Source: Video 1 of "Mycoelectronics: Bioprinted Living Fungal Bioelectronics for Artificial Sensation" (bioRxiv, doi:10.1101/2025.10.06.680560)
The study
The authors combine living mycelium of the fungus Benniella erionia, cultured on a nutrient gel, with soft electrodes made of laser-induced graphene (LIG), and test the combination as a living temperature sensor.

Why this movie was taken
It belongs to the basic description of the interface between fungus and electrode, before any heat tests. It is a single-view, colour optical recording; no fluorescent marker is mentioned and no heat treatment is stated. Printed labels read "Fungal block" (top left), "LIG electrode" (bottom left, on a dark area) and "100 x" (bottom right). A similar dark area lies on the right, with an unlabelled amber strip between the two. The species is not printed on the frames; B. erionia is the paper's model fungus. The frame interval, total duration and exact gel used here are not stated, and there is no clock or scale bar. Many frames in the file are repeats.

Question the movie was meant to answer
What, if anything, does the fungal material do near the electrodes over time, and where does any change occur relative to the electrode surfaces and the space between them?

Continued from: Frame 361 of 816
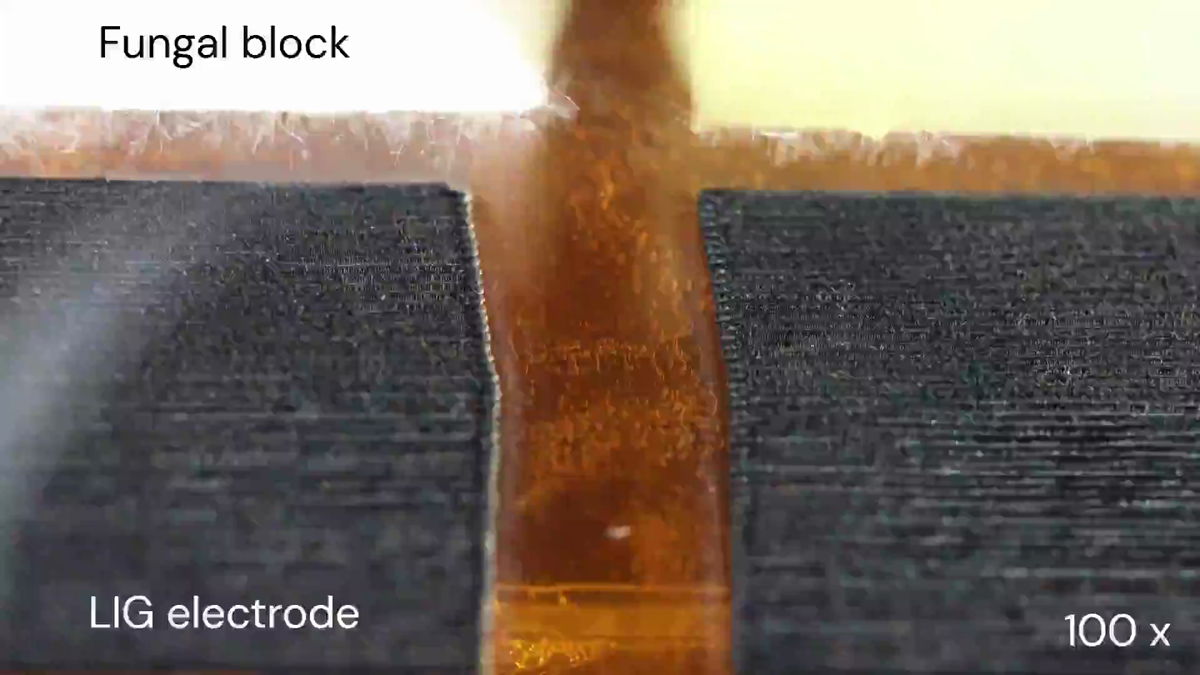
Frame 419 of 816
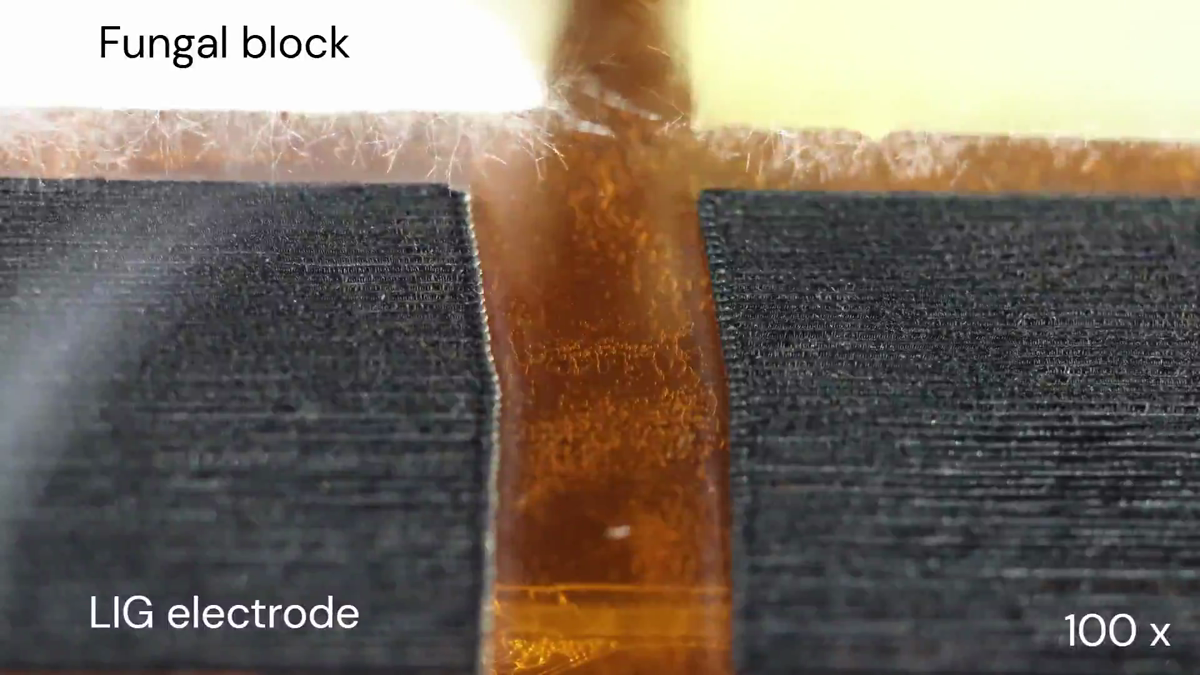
The mycelium has now closed the gap on the labelled side at a few points. Hyphae there lengthen steadily into a dense, forked fringe. Single tips reach the electrode first in its outer part and, shortly afterwards, at its inner corner, and both now extend slightly past the graphene edge. The two places lie far apart along the electrode, so these are individual leading hyphae rather than one front arriving together. A single view can't show whether they touch the surface or pass above it.

The unlabelled block's short projections have grown into a branched fringe, its longest hyphae spanning more than three-quarters of their gap. Such coordinated lengthening confirms living mycelium in both blocks, with this one lagging.

Above the strip, hyphae from the two facing corners extend toward each other and nearly meet. The labelled block's strands look thick and soft-edged, so they are probably aerial hyphae or loose bundles out of focus. A link here would join the blocks directly without touching graphene, but neither contact nor fusion is visible. The strip further down remains uncolonised.

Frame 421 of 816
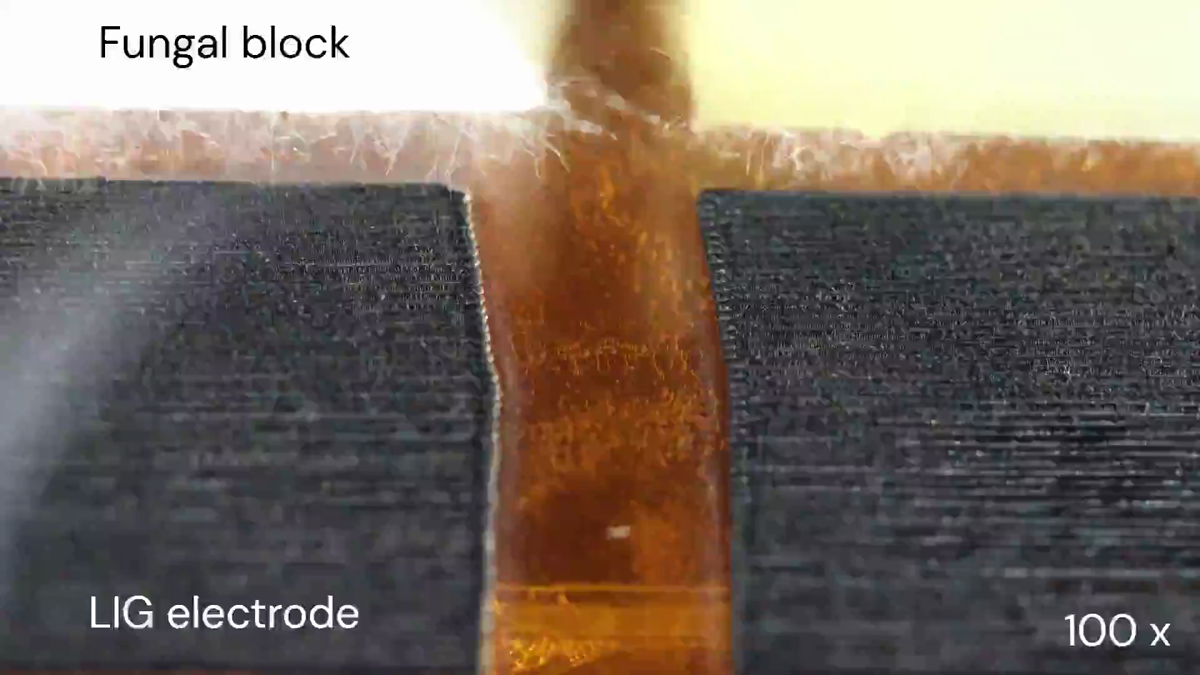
The mycelium made no measurable advance over these two frames. Both fringes keep their reach, and the thicker strands above the strip still stop short of a visible join between the blocks. Fine tips and graphene texture lose detail together, again from compression, so the hyphae have neither withdrawn nor collapsed.

The first footholds on the labelled electrode survive this loss of detail. At the inner corner, the thin hypha that passed the graphene edge is still traceable just beyond it. In the outer part, where the fringe is densest, faint pale marks lie just inside the edge at several points. Each follows on from the fringe outside, so some are probably further hyphae arriving, although smeared detail could add to them. If so, they should lengthen from that edge as the front advances. The broader haze further down keeps its shape and has no visible connection to the fringe, so it still reads as glare rather than mycelium.

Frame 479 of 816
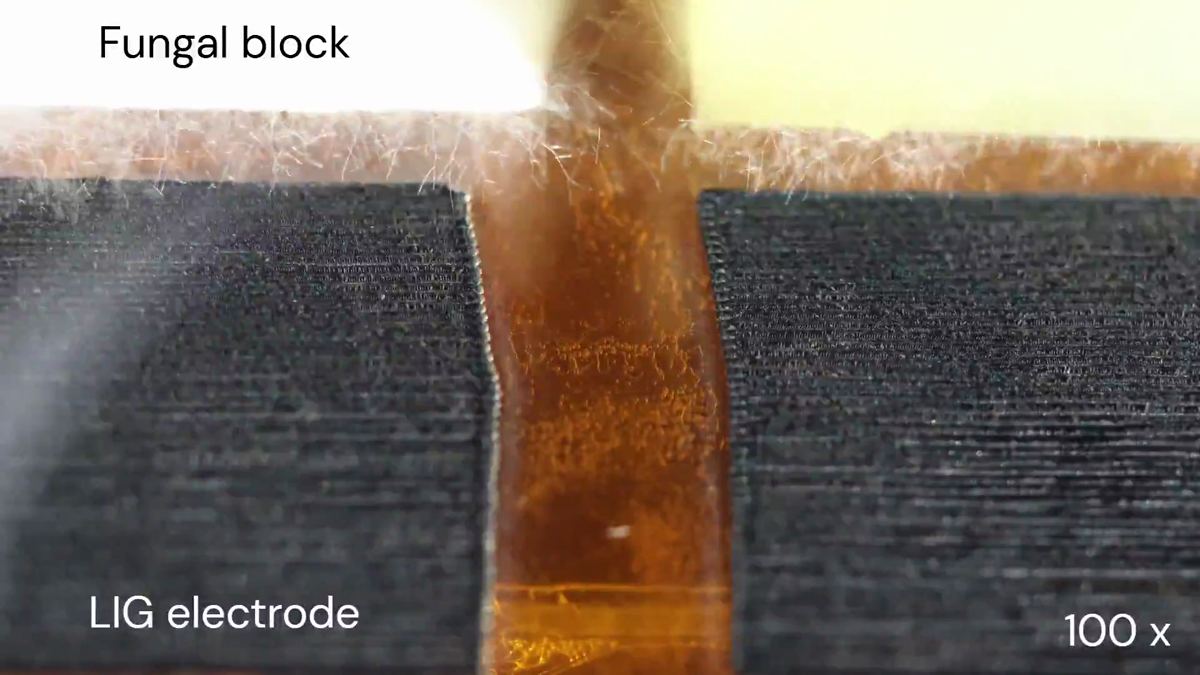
The mycelium is establishing itself on the labelled electrode. In its outer part, the first tips past the edge lengthen steadily inward and new ones join them, forming a pale, ragged patch that now reaches more than half a gap's width beyond the edge. The hypha at the inner corner also extends further, and between these two places separate forked tips now pass the same edge. The stationary haze doesn't behave this way. The patch is deepest where the fringe was densest, so it probably reflects the head start of that part of the front rather than a preference for graphene. Graphene offers little food, so the gel behind probably still feeds these tips. Whether they adhere to the surface or pass just above it stays open, so electrical contact remains unproven.

The second block's fringe also lengthens, and late in the interval its first tips, mostly toward the strip, reach just past their own electrode's edge. Between the blocks, fine hyphae now criss-cross above the strip, making a direct mycelial link likely, though crossing isn't fusion. The strip further down stays uncolonised.

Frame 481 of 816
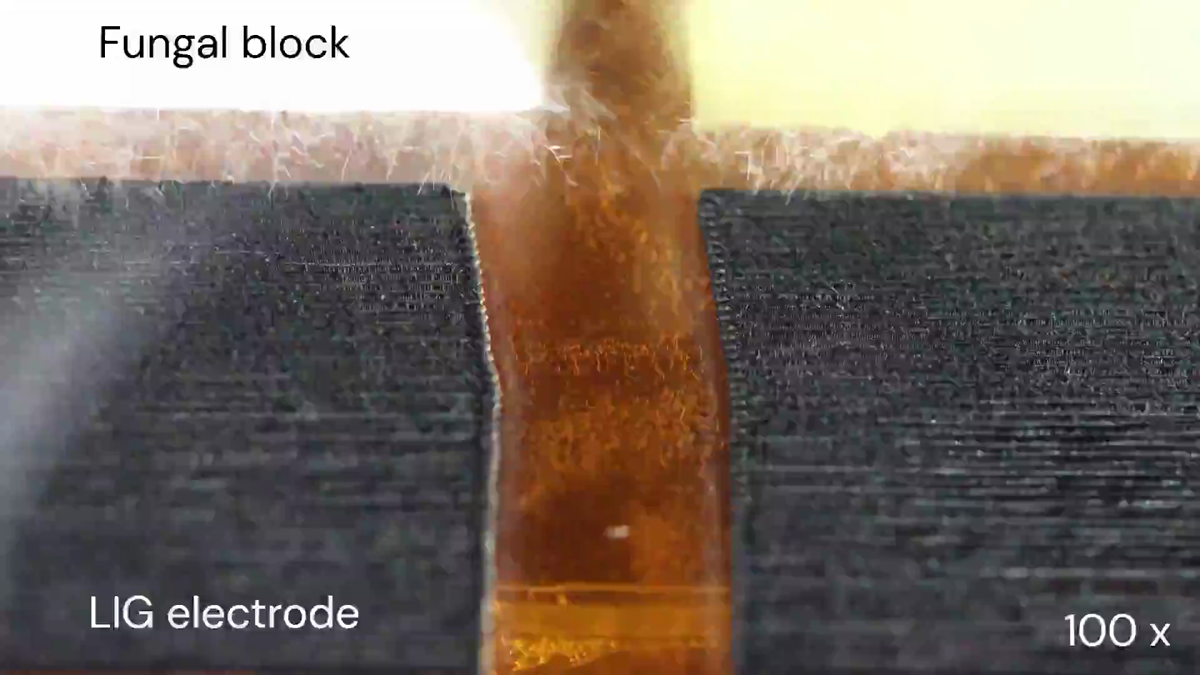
The mycelium made no measurable advance over these two frames, but the hyphae that had crossed onto the labelled electrode hold their ground. The ragged pale patch at its outer part stays attached to the graphene edge with the same reach, and separate tips further along still project just past that edge. Both survive, blurred, a compression loss that softens the ruled texture across both electrodes, which strengthens the reading that they are hyphae rather than grain. The fading of their finest ends isn't retraction, and whether they touch the graphene or pass above it is still open.

Above the strip, the finest criss-crossing hyphae are now too smeared to trace from one block to the other, so a direct link stays likely but unproven. On the second electrode, the clearest tip toward the strip also still projects past the edge, which supports a first crossing there. The strip further down remains uncolonised.

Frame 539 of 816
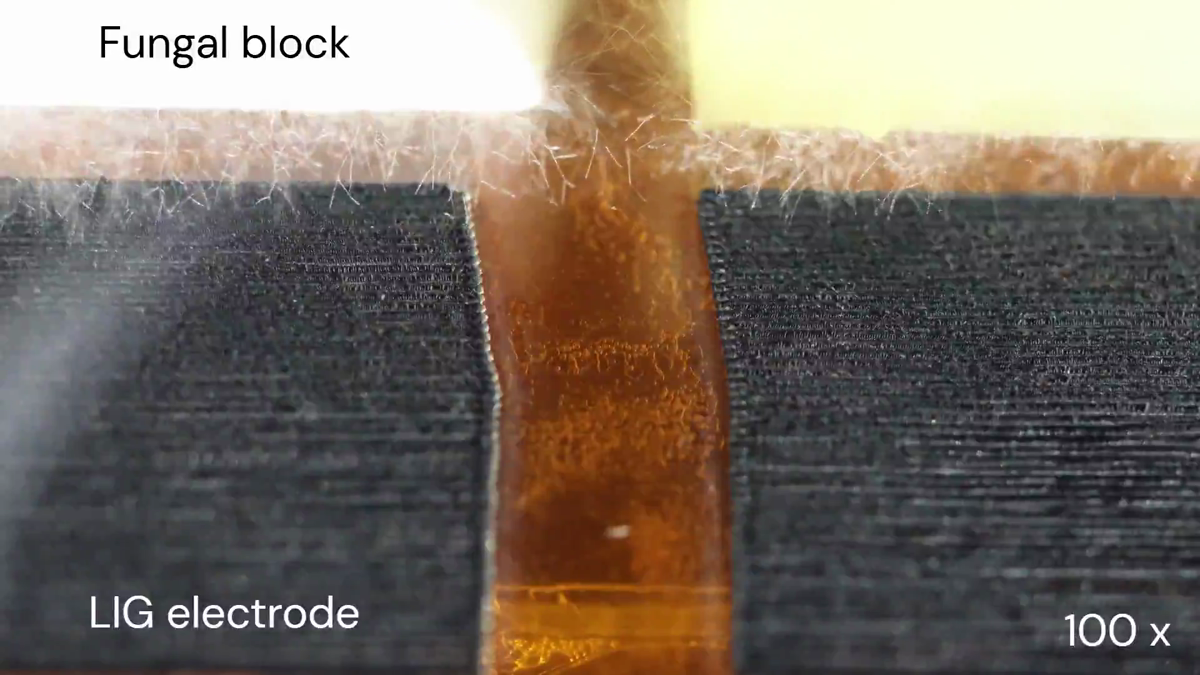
The mycelium is spreading its foothold on the labelled electrode, in width and in depth. Hyphae that had only just passed the graphene edge lengthen steadily into separate forked filaments, and new tips cross along most of that edge, while the older ragged patch deepens by about half. Widening is the larger change, as later hyphae catch up with the pioneers. They keep extending over a surface that offers little food, consistent with continued supply from the gel behind. Ruled graphene still shows between them, so cover is sparse, and surface contact remains unproven.

The second block's hyphae, only a few of which had passed their own electrode's edge, now cross it at many more points, mostly toward the strip, repeating the first block's sequence with a delay. Between the blocks, the criss-crossing hyphae grow denser and a few reach slightly down between the electrode corners. A living path between both electrodes is now plausible, running through the blocks' hyphae rather than along the strip, whose farther part stays uncolonised.

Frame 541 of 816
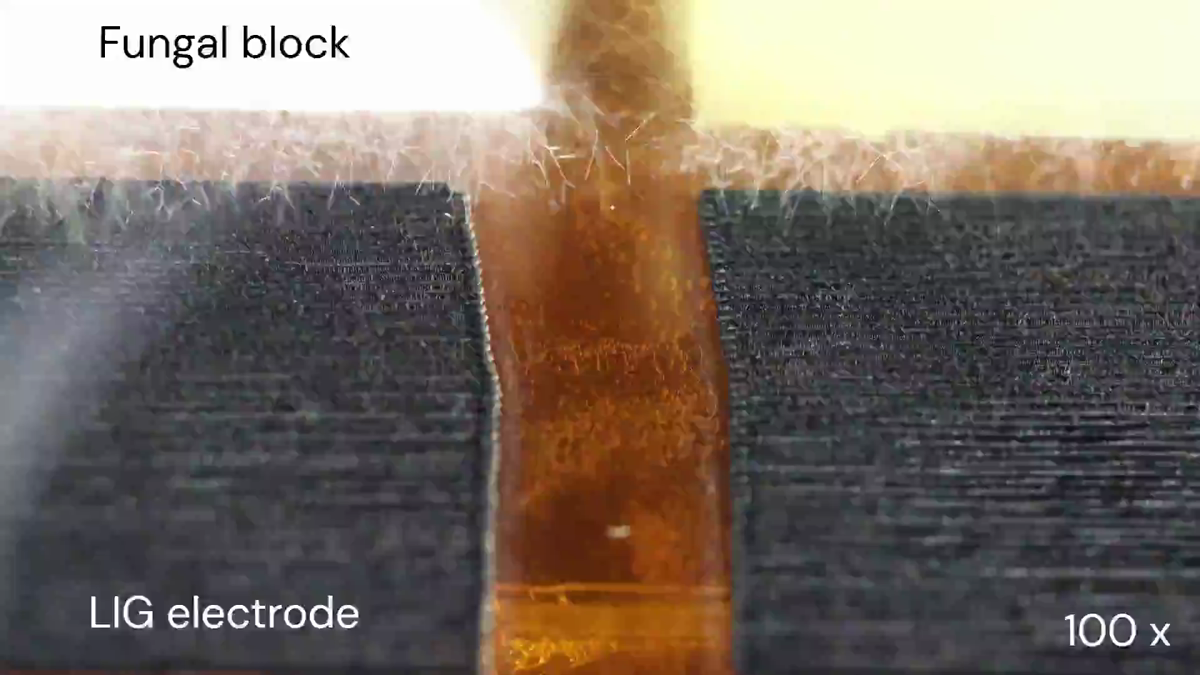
The mycelium made no measurable advance over these two frames, and its foothold on the labelled electrode holds. The forked hyphae past the graphene edge keep their positions and reach, and the older patch toward the outer side is no deeper. Fine arms and ruled texture blur together, again from compression, so thinner-looking filaments aren't withdrawing and the smeared streaks beneath some tips shouldn't be counted as growth.

On the second electrode, the clearest projections toward the strip still extend past the edge despite this loss of detail. That supports my reading that the second block's hyphae have crossed there, although whether they touch the graphene or pass above it remains open.

Between the blocks, the thicker crossing strands persist while the finest can't be traced, so a continuous living path stays plausible but unproven. The farther strip shows no hyphae advancing into it.

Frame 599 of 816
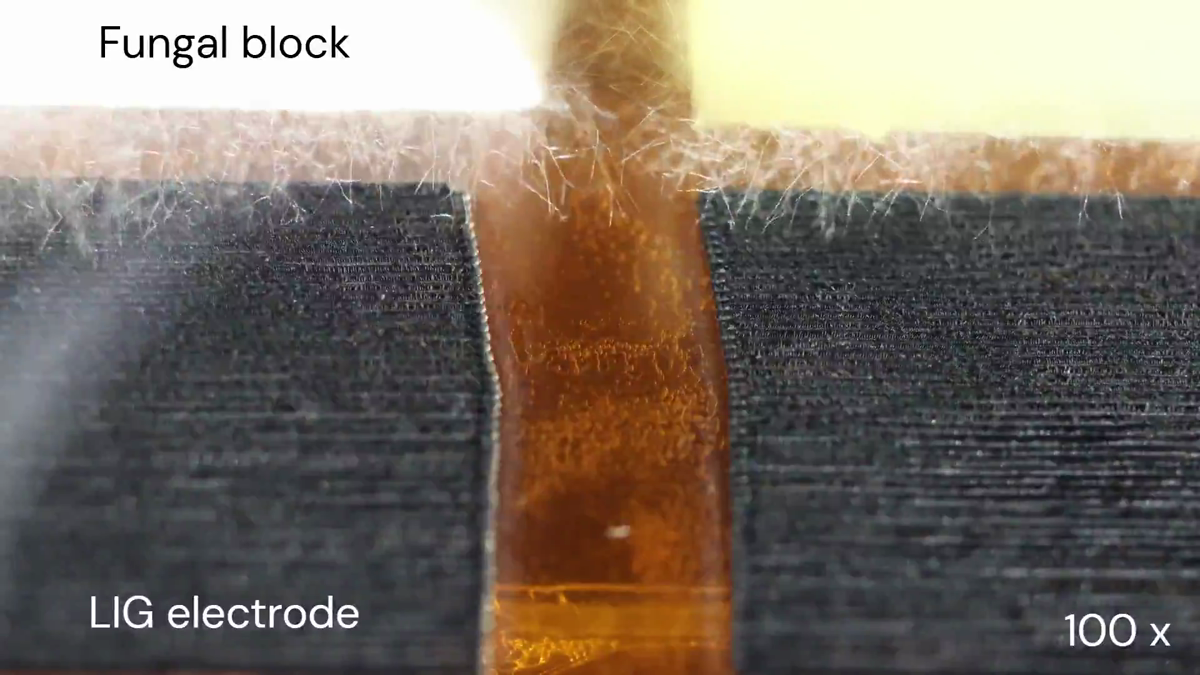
The mycelium is pushing deeper onto both electrodes and branching as it goes. On the labelled one, hyphae already past the graphene edge lengthen steadily at their tips, and several gain new side arms that persist and extend, so these are probably true branches. Each branch adds a growing tip, beginning to turn separate pioneers into an open network. Cover is still uneven: deepest toward the outer side, sparse near the inner corner, with ruled graphene visible between filaments.

On the second electrode, hyphae now clearly extend past the edge at more places, including an isolated pair far from the strip. This supports the earlier reading of crossing there and shows that its front is widening too.

Between the blocks, the criss-crossing hyphae thicken into a tangle, and some tips now hang slightly beyond the level of the electrode corners. Their sharp focus over a blurred strip suggests they are aerial. A living link is increasingly likely, but fusion and electrical contact remain unproven, and the farther strip is still bare.

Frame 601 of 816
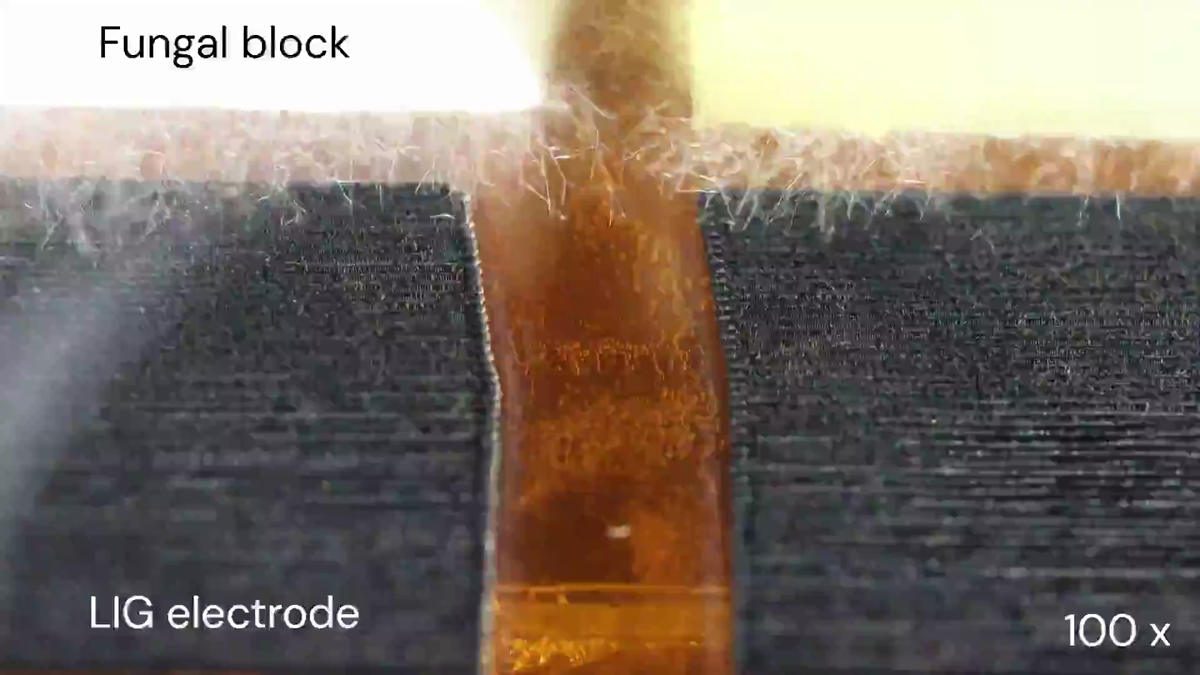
The mycelium made no measurable advance over these two frames, and its foothold on both electrodes holds. On the labelled electrode, the forked hyphae toward the outer side keep the same reach past the graphene edge. The pair of filaments nearer the inner corner also stays in place. The newer side arms are mostly too smeared to follow, so this interval neither supports nor weakens the case for true branching. The gap fringe dissolves into soft blotches as the ruled graphene blurs, which is compression again, not hyphae collapsing or fusing into a mat.

On the second electrode, the clearest hyphae near the strip still extend past the edge, and the isolated outgrowth far from it remains partly visible, which supports real crossing there too. Between the blocks, the thicker strands and lowest hanging tips persist, but no single hypha can be traced across. The living link therefore stays likely but unproven, and the farther strip is still bare.

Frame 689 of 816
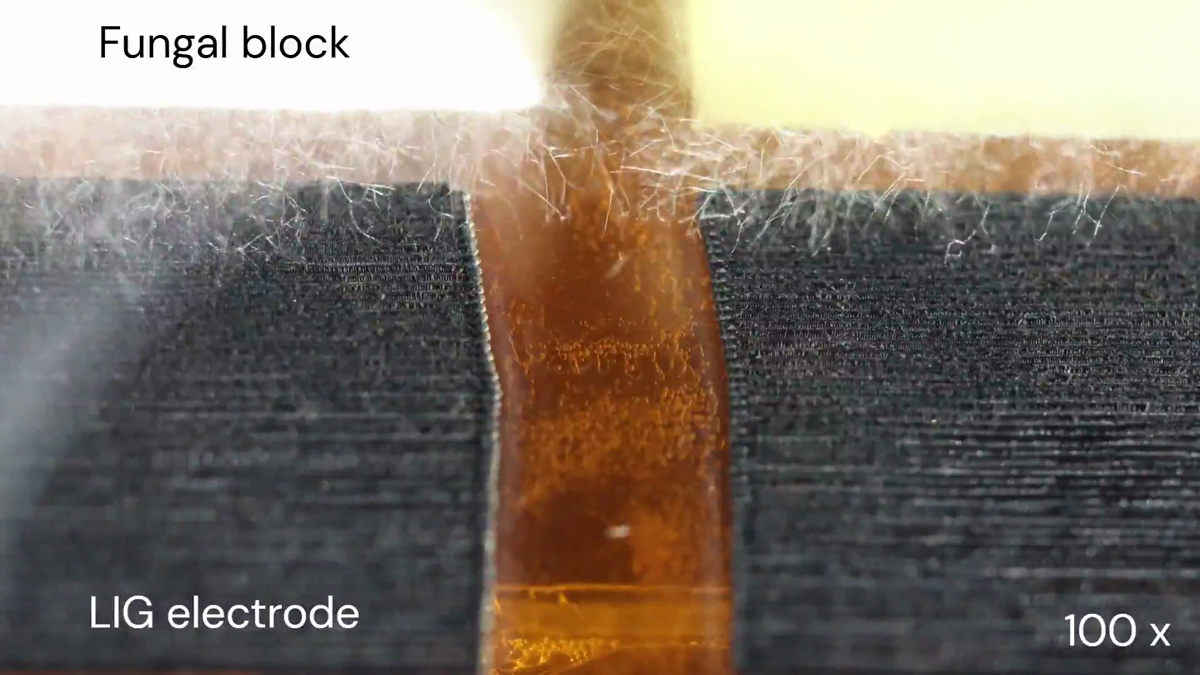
The mycelium is turning its foothold on both electrodes into a branching network that keeps moving inward. On the labelled electrode, forked hyphae lengthen steadily and new arms fill the spaces beside the older patch, whose deepest edge advances by about a third. Several arms now cross, which would give neighbouring hyphae chances to meet, though I can't see fusion.

The second block's hyphae reach nearly twice as far past their electrode's edge as before, and the isolated outgrowth far from the strip has lengthened and forked. Between it and the strip, one fine tip appears late and curls into a hook. Such turning suggests a tip responding to local surface or simply wandering, rather than steady attraction to graphene.

Over the strip, the second block's corner sends long, straight hyphae toward the first block, the longest reaching about midway, and others turn over the side of its electrode into the strip. The first block's lowest tips there barely descend. A faint pale mark appears late just beneath and lengthens, so it is probably an out-of-focus hypha, but has no clear connection. The farther strip is still bare, and electrical contact remains unproven.

